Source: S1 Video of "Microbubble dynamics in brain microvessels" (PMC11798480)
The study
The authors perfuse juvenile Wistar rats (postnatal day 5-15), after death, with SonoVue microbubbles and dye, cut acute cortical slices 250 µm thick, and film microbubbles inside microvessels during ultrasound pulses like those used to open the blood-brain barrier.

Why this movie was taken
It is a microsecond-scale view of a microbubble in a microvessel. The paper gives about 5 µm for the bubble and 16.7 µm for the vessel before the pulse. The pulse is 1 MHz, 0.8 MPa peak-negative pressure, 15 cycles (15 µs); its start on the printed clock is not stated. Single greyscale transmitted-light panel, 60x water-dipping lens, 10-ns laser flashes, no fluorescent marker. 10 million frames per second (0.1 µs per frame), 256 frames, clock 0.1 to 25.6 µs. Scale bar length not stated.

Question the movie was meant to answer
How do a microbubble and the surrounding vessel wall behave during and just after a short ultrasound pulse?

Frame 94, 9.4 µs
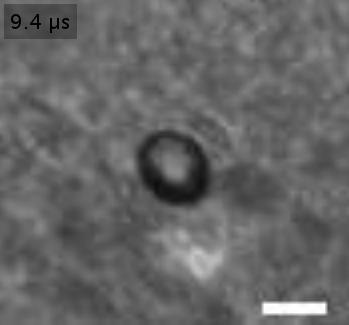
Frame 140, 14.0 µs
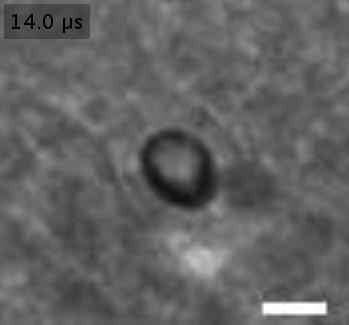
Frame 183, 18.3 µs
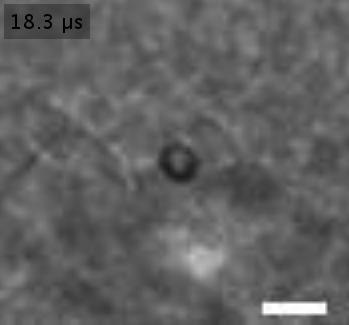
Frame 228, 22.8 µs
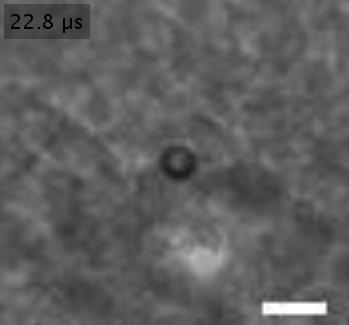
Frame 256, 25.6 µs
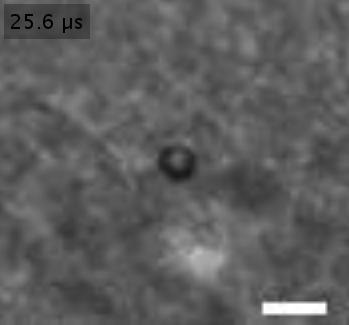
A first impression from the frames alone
Bubble oscillation grows again after it had almost died away. Seen: after ring-down the diameter varies by only about 5% near 20.7-21.8 µs. Dips then deepen at about 22.3, 23.2, 24.1 and 25.1 µs, to about a fifth of the diameter; the kymograph shows the later notches. Established: free damped volume ringing should only decay. Inference: energy is arriving (weak echo, transducer tail, pulsation of another bubble out of view) or returning from another mode such as shape oscillation. The tissue sway that marked the sound does not visibly return, so an external wave would have to be weak. A bubble close to its own resonance could detect sound too weak to move the tissue visibly. If echoes do this, effective exposure outlasts the nominal 15 cycles.

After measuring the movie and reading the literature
Quietened bubble pulses again, probably from leftover sound
In one of three filmed recordings, a microbubble in a brain vessel almost stops pulsing after an ultrasound burst and then clearly pulses more strongly again within about 3 microseconds, probably because weak leftover sound from the apparatus is still reaching it, though the sound at the bubble was not measured.

Regrowth of the pulsation is shown in one recording of three; its cause is inferred. The deciding test, a pressure record at the slice for this 15-cycle pulse with the objective in place, and again with an absorber, cannot be run from the files.

After about 15 violent cycles the bubble rings down, nearly stops, and starts again. Its 1-MHz radius amplitude falls from about 1.6 display pixels at 18.9 µs to 0.36 at 21 µs, then rises to about 2 at 24.4 µs, over a tenth of the radius. The dips fall where the first reader put them. Three edge thresholds and integrated darkness agree. A fixed synthetic ring on the same moving background never imitates it (0 of 25), and the late rise over both the early stretch and the lull has intervals clear of zero. Shape modes are small.

The phase turns by more than half a cycle across the lull. This is expected if one oscillation dies or is cancelled while another, near the same frequency, takes over. Both leftover sound and free beating could do it. Two undamped free modes fit almost as well as a late drive, but decay times of 2 µs or less ruin that fit, and free bubbles are expected to decay that fast (assumed damping). Beating therefore stays open, but less likely.

Sound does persist: far tissue still sways at 1 MHz by about 0.1 pixel, roughly 1.7 to 6 times noise. It does not grow with the bubble, which counts against a simple picture unless the later wave comes from another direction. The authors' S2 Fig, for a longer, weaker pulse without a slice, shows residual sound that fades and regrows, clearly with the box and less clearly without. The lull times are similar, not equal: 6-9 against 5-6 µs after the drive.

The companions do not settle it. S2 has clear late pulsation, but its rise over the early stretch is not significant; S3 is weaker still.

The paper's text does not mention the revival, and Fig 2A draws the bubble as flat lines because the swing is below the native pixel. The nearest opened result is delayed re-oscillation of laser bubbles in a cuvette, driven by container feedback; reflections from the objective are a recognised hazard. What remains new is one example in a brain microvessel, chiefly an apparatus effect. Its practical message is narrow: in this recording, do not treat the time after the pulse as silent or fit free damping there.

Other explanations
Free beating of two bubble or bubble-vessel modes with no drive: about 10%, raised after the added test. For: two undamped free modes near 0.96-0.97 and 1.07-1.10 MHz fit with R2 0.87-0.92, and an amplitude null with a phase turn is what beating gives. Against: it needs essentially no damping; with decay times of 2 µs or less R2 falls to 0.42-0.51, and estimated free decay is about 0.6-2 µs (assumed damping, unmeasured in a vessel). The slow decay before the lull (1.59 to 1.17 px in 1 µs) suggests the bubble was already being driven.
Pulsation of another bubble out of view: about 7%. For: the authors say bubbles may lie outside the focal plane. Against: a free neighbour should also decay. No test in the files excludes it.
Energy return from a shape mode: about 3%. Against: n=2 and n=3 amplitudes are small and rise together with the radius, rather than being spent; modes along the line of sight are not seen.
Segmentation, focus, motion or flash noise: about 2%. Against: 0 of 25 synthetic controls, three thresholds and integrated darkness.
Within the favoured cause, a transducer-face echo is undecided: the 20-µs round trip over the 15.2-mm focal length fits an onset near 21-22 µs, but the phase turn does not favour a same-direction wave.

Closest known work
PMC10633529 (opened, passages): nearest for the phenomenon. Laser-made bubbles in a cuvette show time-delayed re-oscillations caused by feedback from the container. Same: a quietened bubble is set going again by its surroundings. Differs: large laser bubbles, wall vibration and liquid motion, about 100-µs times, no ultrasound burst, coating or tissue.
PMC11798480 (source, opened): S2 Fig has residual sound of similar fade-and-regrow form; not linked to a bubble.
PMC10945333 (opened, passages): orthogonal or angled transducers limit such microscopy to shorter pulses to avoid reflections from the objective. Same hazard; no revival in the passages read.
PMC10565720 (opened, passages): 1-MHz bubble imaging with the HPV-X camera; proposes absorber against reflections; no revival in the passages read.
PMC4292031 (not opened; search extract only): standing waves in a small chamber.
Left as new: one record of such a revival for a coated bubble in a brain microvessel. Eight searches of titles and abstracts found no other, which is weak evidence of absence.

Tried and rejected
Threshold-area diameter: broken rings gave outliers (frames 204, 211, 223, 227); replaced by the profile radius. Patch phase-correlation of tissue was disturbed near the bubble; replaced by whole-field gradient registration outside it. Static blob as control: too noisy; replaced by synthetic rings. Constant ratio of bubble to sway: rejected. Repeat of the regrowth in S2 and S3: not established. In S3 a few synthetic controls gave very large values (up to 3.4 px), so that movie is a weak test. Two free modes with realistic damping: poor fit; without damping: not rejected by fit alone. S2 Fig could not be digitised; times read by eye.

